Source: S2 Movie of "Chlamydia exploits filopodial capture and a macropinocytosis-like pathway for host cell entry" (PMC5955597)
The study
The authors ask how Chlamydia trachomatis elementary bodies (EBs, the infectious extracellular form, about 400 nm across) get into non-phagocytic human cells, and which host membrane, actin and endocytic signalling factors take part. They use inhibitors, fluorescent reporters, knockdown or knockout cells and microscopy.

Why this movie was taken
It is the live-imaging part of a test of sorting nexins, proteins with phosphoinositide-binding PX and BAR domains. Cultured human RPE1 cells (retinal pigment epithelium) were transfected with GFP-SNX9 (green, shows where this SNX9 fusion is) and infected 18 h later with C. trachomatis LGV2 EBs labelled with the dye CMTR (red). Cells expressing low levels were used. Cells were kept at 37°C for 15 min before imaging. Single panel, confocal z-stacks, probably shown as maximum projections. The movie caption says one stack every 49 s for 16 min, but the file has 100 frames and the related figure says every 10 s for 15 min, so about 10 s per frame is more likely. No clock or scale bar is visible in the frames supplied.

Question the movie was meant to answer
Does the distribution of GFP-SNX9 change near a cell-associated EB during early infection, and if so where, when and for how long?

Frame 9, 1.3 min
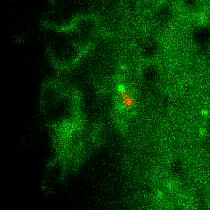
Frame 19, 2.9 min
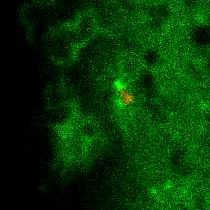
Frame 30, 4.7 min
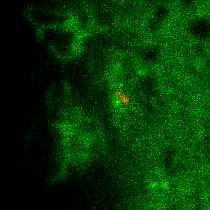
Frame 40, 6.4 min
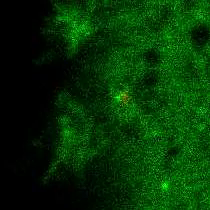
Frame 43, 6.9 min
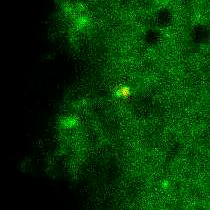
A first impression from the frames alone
SNX9 stays at one EB for about 15 min in successive, differently placed episodes. Seen: SNX9 builds beside the CMTR signal within about the first minute and brackets it on two sides to about 4.1 min. It is then mainly on the edge-facing flank, overlaps CMTR from about 6.7 min, reaches its maximum near 11-12 min, drops by about 14.5 min and is still present at 16.0 min. Established: SNX9 at a single clathrin-coated pit normally lasts tens of seconds. Inference: one scission event does not explain this. The site may be re-used by repeated phosphoinositide and actin cycles, entry may be stalled, or SNX9 may persist on an early vacuole. Overexpression and the uncertain frame interval weaken the timing.

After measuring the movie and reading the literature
SNX9 lingers beside, then on, attached Chlamydia
In the one site filmed, a membrane-bending host protein sits beside attached Chlamydia for about six minutes and then directly on one for about seven more. The red signal looks like two touching bacteria at first, so the movie does not show repeated rounds at a single bacterium.

When Chlamydia trachomatis settles on a cell, the host's membrane-bending protein SNX9 gathers nearby. The first reader proposed that it returns to one bacterium in successive, differently placed episodes for about 15 minutes. Persistence at this one site, in one cell, is real. "One bacterium" and "repeated episodes" are not established. The deciding tests, inside/outside staining, z-stacks, more sites and endogenous SNX9, cannot be run here.

Early on, two green patches flank the red signal. The upper peaks at 3.7 min and is gone by about 5.3 min; the lower, edge-facing one dips and recovers, lasting to about 7 min. Directly on the red there is little SNX9 until about 6.7 min. It then rises about threefold and holds one unbroken plateau for about 7 min, falling near 15 min with some left at the end. The 11-12 min peak is one of area, because brightness is clipped. So the site goes from flanks to coat, never empty between.

Two facts undercut re-use at one bacterium. First, by one fixed rule the red signal is two bodies about 0.4 µm apart in 38 of 39 early frames and in 0 of 45 later ones. Touching bacteria, each with its own SNX9, would give differently placed spots without recycling. This is inference: an elongated single body explains about half of the gain, some isolated bacteria in the other movie also gain from a second body, and debris or smear could mimic it. Second, the switch to overlap falls in a disturbed stretch (frames 39-43): red halves and jumps back, the cell image decorrelates, and ruffle puncta appear suddenly. SNX9 on the red had begun just before the jump, so the switch is probably genuine, but the bacterium's identity across it is not secure.

Long persistence alone is not special. One site without red stayed above background in 93 of 94 frames, although more weakly. Coated pits are a poor yardstick, because SNX9 also acts at macropinosomes and the source saw no clathrin enrichment at entry sites.

The paper already describes the sequence: adhesion near SNX9-rich ruffles, then puncta overlapping the bacterium for about 400 s. Its Fig 6C displays the flanks and late remnant without discussing them. Related SNX18 moves from ruffle to closing vacuole during Salmonella entry, faster; dynamin-linked Chlamydia uptake takes about 3 min elsewhere. The captions' frame intervals appear swapped, supporting 10 s here.

Verdict: a largely reported two-stage recruitment at probably two bacteria (n = 1 site); cyclic re-use is not supported, and mechanism is untested.

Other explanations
1. Repeated SNX9 cycles at one EB (the reader's idea), about 10%. For: differently placed spots; the lower spot dips at fr 29 and recovers (58 to 97-113). Against: the site is never empty, the on-EB phase is one plateau, and red is probably two bodies early.

2. One slow or stalled entry of a single EB, about 25%. For: ordered flank-to-overlap change; about 1.5 µm net red displacement. Against: the red doublet (38 of 39 frames). Closure cannot be seen. Published uptake with dynamin 2 takes about 180 s in Cos7 cells.

3. Focus or stack shift makes the whole switch, about 10%. For: red dip, correlation loss and sudden ruffle puncta at fr 39-43. Against: green on the red starts at fr 41-42 before red recovers, the upper flank spot is lost at fr 24-33 without such a disturbance, and cell-body mean and vacuole contrast stay steady.

4. Long persistence is general for overexpressed GFP-SNX9; compatible with all of the above. For: 1 site with no red above residual bleed-through (mean 6.8, maximum 14) exceeds the null 95th percentile in 93 of 94 frames, fr 6-99. Against: it is weaker (median excess 63, above the 99th percentile in only 33 of 94 frames) than the EB spot (about 150-170), and it was chosen as the longest linked track. S14 shows puncta in non-infected cells and tubulation in high expressers.

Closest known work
NEAREST: PMC5955597 (source, opened): the same movie; ruffle proximity, then EB-overlapping SNX9 for about 400 s. Left over: flank patches, probable red doublet, residual SNX9 at 16 min, all from one site.

PMC11164928 (opened, passages): live dynamin 2 and actin at C. trachomatis entry sites; uptake about 180 s, prolonged to 380 s by dominant-negative dynamin. Same: live scission-factor recruitment at EBs. Differs: dynamin, Cos7 cells, many events, faster.

PMC7147113 (opened, passages): endogenous SNX9 in filopodia contacting C. trachomatis in RPE-1; fixed, so no timing at EBs.

PMC5471308 (opened, passages): paralogue SNX18 goes to ruffles, then transiently to the closing Salmonella vacuole. Same: ruffle-then-vacuole order. Differs: faster, other bacterium and protein.

PMC2966440 (opened, passages): SNX9 on early macropinosomes within 5 min of formation; not limited to coated pits.

PMC5481832 (opened, passages): SNX9 arrives tens of seconds after clathrin, before dynamin, at late coated pits. Weak comparator, because the source saw no clathrin enrichment at entry foci.

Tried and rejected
- Bleed-through: red from green is about 10% or less (up to 17 counts at green 140-180) and was subtracted; a small residual remains at bright green. Green is low at bright red in fr 1-39, so CMTR does not create the later overlap.
- Duplicate or spliced frames: none, apart from the black last frame.
- Green bleaching: cell-body mean falls 94 to 78, too little to explain the loss after fr 87.
- Red fades from about 130 to 16. Bleaching and depth cannot be separated, so it was not used as evidence of entry.
- Binned doublet fit gave gains of 35-56%; the stricter single-frame fit gave 13-49%. The smaller values are the ones to trust.
- S1 as an SNX9 replicate: rejected, different reporter and crowded endosomes.
- Identity of the red bodies through fr 39-43: not traceable.
- The linker can join successive puncta, so lifetimes describe sites, not single structures.

